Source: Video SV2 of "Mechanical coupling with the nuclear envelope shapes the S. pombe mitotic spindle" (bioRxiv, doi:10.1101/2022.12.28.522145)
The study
The authors use laser ablation in live mitotic Schizosaccharomyces pombe cells to study the mechanics of the spindle, a single bundle of microtubules held together by crosslinking proteins, and its relation to the nuclear envelope, which stays closed during mitosis.

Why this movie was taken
It belongs to the first part, on crosslinking within the spindle. The cells lack Ase1 (ase1Δ, strain MWE3), a passive crosslinker found mainly where antiparallel microtubules overlap in the spindle midzone. Control cells with Ase1 are filmed separately. Tubulin is labelled with GFP-Atb2, the only marker, shown here in inverted grey (dark = more signal). Single panel, spinning disk confocal, about 3.5 s per frame. The printed clock (min:sec) runs from -00:17 to 02:09; time zero is presumably the ablation. The two arrowheads in the first frame presumably mark the cut site (not stated). Scale bar probably 2 µm, as in the matching figure.

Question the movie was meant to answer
How do the two parts of a spindle behave after it is cut by laser in a cell without Ase1?

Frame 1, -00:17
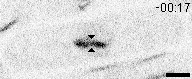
The mitotic cell has gathered its GFP-Atb2-labelled microtubules into one short bundle, the spindle, inside a nucleus whose envelope stays closed. In fission yeast generally, microtubules grow from a spindle pole body at each end, and those from opposite poles overlap antiparallel in the midzone. There, kinesin-5 (Cut7) slides them apart and pushes the poles outward, while inward-directed motors and, before anaphase, chromosome attachments resist. Ase1 normally bridges the overlap passively, mostly from anaphase onward (PMC6826280), helping to hold the two halves together. This cell lacks it, so whatever cohesion remains must come from motors and other crosslinkers.

The spindle is still intact: tubulin runs continuously from pole to pole over roughly 3 µm, if the bar is 2 µm. Wild-type spindles pause near 2 µm before anaphase in one study (PMC6826280), so this one may be in late metaphase or early anaphase, though no chromosome marker confirms it. The tubulin is denser in the two halves and about a fifth weaker between the arrowheads, which could mean fewer microtubules overlap there; this frame is dim, so the point is tentative. The thin, faint bundles nearby probably are interphase microtubules of neighbouring cells.

The cut should break the mechanical link between the poles. How the fragments then move, shorten or rejoin will show what forces act on each half, and whether microtubules can be recaptured and crosslinked without Ase1.

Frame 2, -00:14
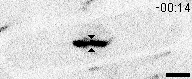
The spindle is still uncut, holding its poles about 3 µm apart without Ase1. Over 3 s it neither lengthens nor shortens measurably, so the outward push, probably from kinesin-5 sliding and microtubule growth, is roughly balanced by inward forces, or elongation is too slow to detect in one interval.

The much stronger GFP-Atb2 signal is unlikely to be new polymer: a bundle could hardly gain that much tubulin in 3 s, and the neighbouring cells' microtubules fade at the same moment, as expected if the focal plane moved onto the spindle. Tubulin runs unbroken through the cut site, but the middle remains about a tenth weaker than the two halves even in better focus, and saturation must hide part of the difference. Fewer microtubules probably cross the midzone than fill the halves, as expected where only those long enough to reach the opposite half remain; whether loss of Ase1 thins it further cannot be told here.

A faint wisp angles off one pole, possibly a few microtubules splayed from the bundle or a short astral microtubule.

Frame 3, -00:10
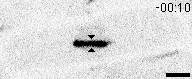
The spindle remains uncut and holds its length at about 3 µm, so over the two intervals since the first frame its poles have been in near balance, or moving too slowly to resolve. In wild-type fission yeast, metaphase spindles hold a roughly constant length, whereas anaphase B elongation, at around 1 µm per minute, would add only about 0.06 µm per frame. This brief baseline therefore cannot settle the stage. It does show that this bundle stays straight and coherent without Ase1, probably through kinesin-5 and other remaining crosslinkers.

The midzone is still slightly weaker than the two halves, by a little under a tenth, although saturation makes the narrowing hard to see. Its persistence through three frames makes a thinner midzone more likely than noise.

The faint wisp at one pole persists but now lies closer to the spindle axis. A short microtubule may have pivoted about the spindle pole body, although replacement by another or a focus shift would look the same. Either way, the spindle itself did not turn.

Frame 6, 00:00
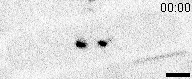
The laser has severed the spindle, leaving a pole-attached stub on each side with no detectable tubulin between them. The spindle held near 3 µm until about 3 s before this frame, so the break is abrupt. A gap of about 0.9 µm is probably too wide for the cut alone. Bleaching may widen it, since the nuclear haze of presumably free GFP-tubulin also dims at this moment, although losing the spindle's out-of-focus light would dim it too; freshly exposed plus ends, typically unstable after severing, may already be depolymerizing toward the poles.

The outer ends, which approximate the poles, have not sprung outward; they lie roughly 0.2–0.3 µm closer together. Dimmer signal could exaggerate this, but it suggests the intact spindle was pushing against inward load, possibly from the nuclear envelope or chromosomes. Both stubs tilt slightly, as expected once the bundle no longer aligns them. The wisp persists beyond one pole, consistent with an astral microtubule.

The bundle's middle was still its thinnest part in the last frames before the cut, so the laser probably had fewer microtubules to sever there than elsewhere.

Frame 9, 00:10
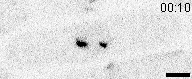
The two half-spindles stay separated for 10 s, with no detectable microtubules bridging them. Their outer ends remain about 2.6 µm apart, so the slight inward shift seen at the cut has not continued. Either the compressive load relaxed almost at once, or the initial change was partly loss of signal. Inward forces on the poles now seem weak, or balanced by drag and attachments to the nuclear envelope.

The half that carried the wisp loses tubulin, mostly in the first 3 s: its cut end retreats by roughly 0.1 µm and it becomes thinner, then roughly stabilizes. That fits brief depolymerization of severed plus ends, though bleaching or defocus could contribute. The other half keeps its size, probably because its remaining microtubules are bundled and anchored at the spindle pole body.

The smaller half tilts more than before, suggesting it can pivot. The wisp fades by 7 s, but a neighbouring cell's microtubule fades too, so focus drift may explain its loss.

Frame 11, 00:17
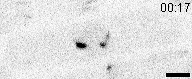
The smaller half-spindle is losing more tubulin while a thin microtubule, or a few together, extends about 1 µm from its pole side, steeply off the old spindle axis. This filament appears within one 3–4 s interval and then persists at similar length. Growth alone would require well over 10 µm/min, against a few µm/min typical of fission yeast, so an existing microtubule probably pivoted about the spindle pole body or came into focus. It may be the earlier wisp swung outward, or a microtubule splayed from the stub; one marker cannot say whether it lies inside the nucleus.

The stub itself dims and shrinks to a small spot, mainly by 17 s, while the other half stays dense. Continued depolymerization, splaying or local tilt out of focus could explain this better than uniform defocus.

The halves' centres stay about 1.8 µm apart with no visible bridge, so neither pole collapse nor reconnection has begun.

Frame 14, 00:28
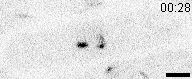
The smaller half-spindle's thin filament is swinging about its base, from leaning about 30° outward of perpendicular, away from the other half, to leaning slightly inward by 28 s. That is about 35–40° in 10 s, in one direction, at roughly 1 µm length, which favours the earlier idea of a pivoting microtubule over new growth. In fission yeast generally, microtubules pivot about the spindle pole body by thermal motion, which helps them meet partners from the other pole (PMC6533735). From 24 s it projects over the nuclear haze, which fits an intranuclear filament, though it could also lie above or below the nucleus. It ends slightly shorter and looks split into two strands, as if a few microtubules had splayed apart; splaying after ablation is reported to be commoner in ase1Δ cells (PMC12871194).

The stub beneath it regains some signal, so tilt or focus explains part of its dimming at 17 s. The denser half rocks slightly and, while it looks similar in size, has lost about a third of its tubulin signal since the cut, most of it since 10 s. Its microtubules are probably shortening or thinning too.

The halves' centres end about 1.6 µm apart, down from 1.8 µm, mostly through the smaller half moving in the last step. Without a visible bridge, this could be the start of inward pole movement or just reorientation.

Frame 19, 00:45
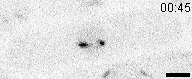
The smaller half-spindle's stray filament keeps swinging toward the other half, leaning inward by about 20–25° at 31–35 s, and is gone by 38 s. It may have completed its swing into the gap, depolymerized or left focus; the stub remains a compact spot, so its pole has not lost all its microtubules.

Faint tubulin then appears in the gap from 38 s, most clearly as a tapering extension of the denser half by 45 s, with fainter signal on the smaller half's inner side around 42 s. In the gap it is about twice the nuclear haze, but falls back to haze level just short of the smaller half. Microtubules are probably growing or pivoting back between the poles, bringing opposite halves within reach of crosslinking motors even without Ase1, but no continuous bridge is resolved.

The halves' centres separate again to about 1.7 µm, then close to about 1.5 µm between 38 and 45 s. Their outer ends also draw in, to about 2.1 µm from roughly 2.55 µm just after the cut; dimmer signal exaggerates this, but it is unlikely to explain all of it. A slow, weak inward movement of the poles is therefore possible. It coincides with the faint gap signal without proving that those microtubules pull.

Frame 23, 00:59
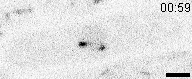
The smaller half-spindle is moving sideways, still not joined to its partner. It shifts about 0.4 µm across the old spindle axis in 14 s, always in one direction but mostly in a single step between 52 and 56 s, while the denser half hardly moves, so this is not stage drift. Its pole is probably sliding with or within the nuclear envelope, or the stub is pivoting about it; without a pole marker these look alike.

At 49 s the smaller half again shows a short filament, pointing inward and opposite to the direction of movement. It leans slightly further inward than the one seen until 35 s, so it may be the same filament continuing its swing. It is fainter by 52 s and gone by 56 s, just as the stub jumps. A microtubule pushing on the envelope could drive such a shift, but thermal motion or a tilt of the whole half would fit as well.

The denser half's inward extension persists to 52 s, then its bright part becomes more compact, leaving only faint, broken tubulin in the gap at 59 s. That suggests exploratory microtubules without stable crosslinking. The halves' centres sit about 1.6 µm apart, so the approach noted at 45 s has not continued.

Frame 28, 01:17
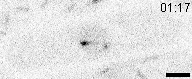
The severed spindle remains unjoined, and both halves are losing detectable tubulin. The smaller half dims at 63 s, recovers as a short tilted rod by 70 s, then fades to a faint spot by 77 s. The recovery shows the first dimming was largely tilt or focus; the later one could be too, or its microtubules may be shortening. The denser half looks strong beside it, but carries only about half the signal it had just after the cut. The haze of presumably free GFP-tubulin filling the nucleus has not dimmed since about 17 s, so general bleaching is a weak explanation, and microtubule loss the likelier one.

At 66–73 s the smaller half's microtubules point inward but off-axis, so they miss the other half's line. The denser half's faint inward extensions come and go, with a tapered one at 77 s, but no bridge is resolved. Probing continues without lasting capture, perhaps because few microtubules meet antiparallel.

The halves' centres end about 1.8 µm apart, within their earlier range, so there is still no pole collapse. The smaller half's sideways movement has stopped and partly reversed, favouring pivoting or fluctuation over sustained pushing. The nuclear haze remains a potential pool for regrowth.

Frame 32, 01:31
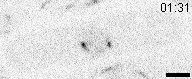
The denser half-spindle now pivots too: it swings about 50° off the old axis between 77 and 87 s, while its outer, presumably pole, end hardly moves. That fits microtubules turning together about a spindle pole body held in the nuclear envelope. The half looks longer and thinner at 87 s, reaching about 1 µm inward, then shorter by 91 s; tilt could explain this as readily as growth and shrinkage.

The smaller half recovers as a tilted rod at 84 s and a compact stub at 91 s, so part of its fading at 77 s was orientation or focus. It regains less than half of the signal it had just after the cut, so net microtubule loss remains likely.

The halves' centres first draw to about 1.6 µm, then separate to about 2.1 µm by 91 s, mainly through the smaller half moving outward, and the outer ends widen as well. That is too quick for ordinary anaphase elongation, and no bridge is visible to push the poles apart, so reorientation or pole movement in the envelope is likelier. The faint tubulin in the gap drops to the level of the nuclear haze at the same time. A weak link between the halves may have been lost, letting them relax apart, though the movie cannot show which came first. With both halves pointing off-axis, antiparallel capture remains absent.

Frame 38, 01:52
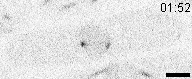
The severed half-spindles are shrinking into short stubs at opposite sides of the nucleus, and still do not rejoin. The denser half keeps its tilted, roughly 1 µm rod until 94 s, becomes fainter and broader by 98–101 s, and is a compact spot by 105–112 s. It loses about 40% of its tubulin signal within 20 s, the steepest loss in either half since the first seconds after the cut. Neighbouring cells' microtubules and the nuclear haze do not fade meanwhile, so its off-axis microtubules probably shortened, although tilting along the line of sight could contribute. Severed spindles of ase1Δ cells are reported to depolymerize over about 2 min, whereas control halves are unusually stable (PMC12871194).

The smaller half sends a faint extension inward at 94–98 s, then loses it and changes tilt again by 108 s. Any tubulin in the gap at 112 s is barely above the haze, so no bridge is established.

The halves' centres stay about 2.0–2.2 µm apart. The widening seen at 91 s therefore persisted, partly because shortened stubs place their centres nearer the poles. The stubs flank the round haze, probably soluble GFP-tubulin filling the nucleus, consistent with poles anchored in its envelope rather than being drawn together.

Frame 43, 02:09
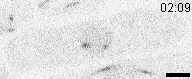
The severed half-spindles draw closer again but still have not rejoined 2 min after the cut. Their centres go from about 2.05 to 1.65 µm apart, at first slowly and faster after 122 s, with both halves moving inward at about 1.4 µm/min together. Minus-end-directed motors could be pulling on a few unresolved microtubules, as the title of earlier ablation work on this yeast reports. But no bridge is visible, the spacing only returns to its earlier range, and the denser half lengthens inward at 129 s, which itself shifts its centre. The separation seen at 91–112 s was therefore temporary.

The denser half spreads and the smaller ends as a faint spot; each now holds only about a quarter of the signal it had just after the cut. Neighbouring microtubules brighten meanwhile and the nuclear haze is maintained, so general bleaching is unlikely to explain this. Microtubule loss is the best reading, and about 2 min is the time reported for ase1Δ halves to depolymerize (PMC12871194), though splaying or focus remain possible.

In this cell, the halves pivot, probe and shrink without lasting reconnection. That fits Ase1 both stabilizing antiparallel contacts and protecting severed microtubules, though one cell cannot separate the two.

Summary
The fission yeast spindle is one bundle in which microtubules from two poles overlap and are crosslinked, so motors can push the poles apart inside a closed nucleus. Without Ase1, this cell still held a straight, roughly 3 µm spindle, slightly thinner in the middle, from -00:17 until the cut. By 00:00 two separate stubs remained, their outer ends slightly closer together. A filament splayed off the smaller half from 00:14, swung inward, was gone by 00:38 and showed briefly again at 00:49. From 00:38 to about 01:27 faint tubulin came and went in the gap, but none became a resolved bridge. The halves' centres meanwhile crept from 1.8 to about 1.5–1.7 µm apart, then moved out to 2.0–2.2 µm once that signal vanished by 01:31, ending near 1.65 µm at 02:09. The denser half swung about 50° between 01:17 and 01:27. Both halves lost tubulin progressively, to about half by 01:00 and a quarter by 02:09.

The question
After the cut, the two halves stay separate, pivot independently, splay and extend transient microtubules, and shrink, without lasting reconnection or progressive collapse. The frames from 00:00 to 02:09 show this; 00:28 shows the splayed filament, 01:17 the absence of a bridge despite a faint extension, and 02:09 the still-separate, faint halves. Inward movement is slight and reversible.

The movie answers for this cell, but single faint microtubules could escape detection and poles are unmarked. The companion movie that is presumably the Ase1 control (Video SV1) differs clearly: the halves are drawn in and lie side by side within about 20 s, the span falls from about 3.9 to 2.7 µm by 00:24, and they merge into one rod by about 01:06. That supports Ase1 helping halves reconnect and be pulled together, although the control spindle was longer. Related work reports that severed ase1Δ halves depolymerize over about 2 min and splay more than controls (PMC12871194), as here.

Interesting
1. At 00:14–00:35 a roughly 1 µm filament swings about 50° inward and seems to split. It could be a nuclear microtubule splayed from the unbundled stub and searching for partners, or an astral one outside the envelope. It projects over the nucleus from 00:24, but its compartment is unknown. Pole and envelope markers with fast z-stacks would distinguish these.

2. Both halves lose tubulin, the smaller in fits and the denser gradually from about 00:17. The nuclear haze and neighbouring microtubules do not fade, so depolymerization is likely. But the control also dims, mostly after 01:10, despite having rejoined, so focus or bleaching may contribute. The earlier loss here (to about 56% against 80% at 00:55) is the firmer difference. Length of each half and marked poles, imaged in three dimensions in many cells, would test this.

3. The halves sit closest while faint tubulin fills the gap and move apart when it vanishes. A weak motor link may pull the poles until it breaks, or both may follow from chance pivoting. Confidence is low. Tracking marked poles after cuts, with and without minus-end-directed motors, would help.

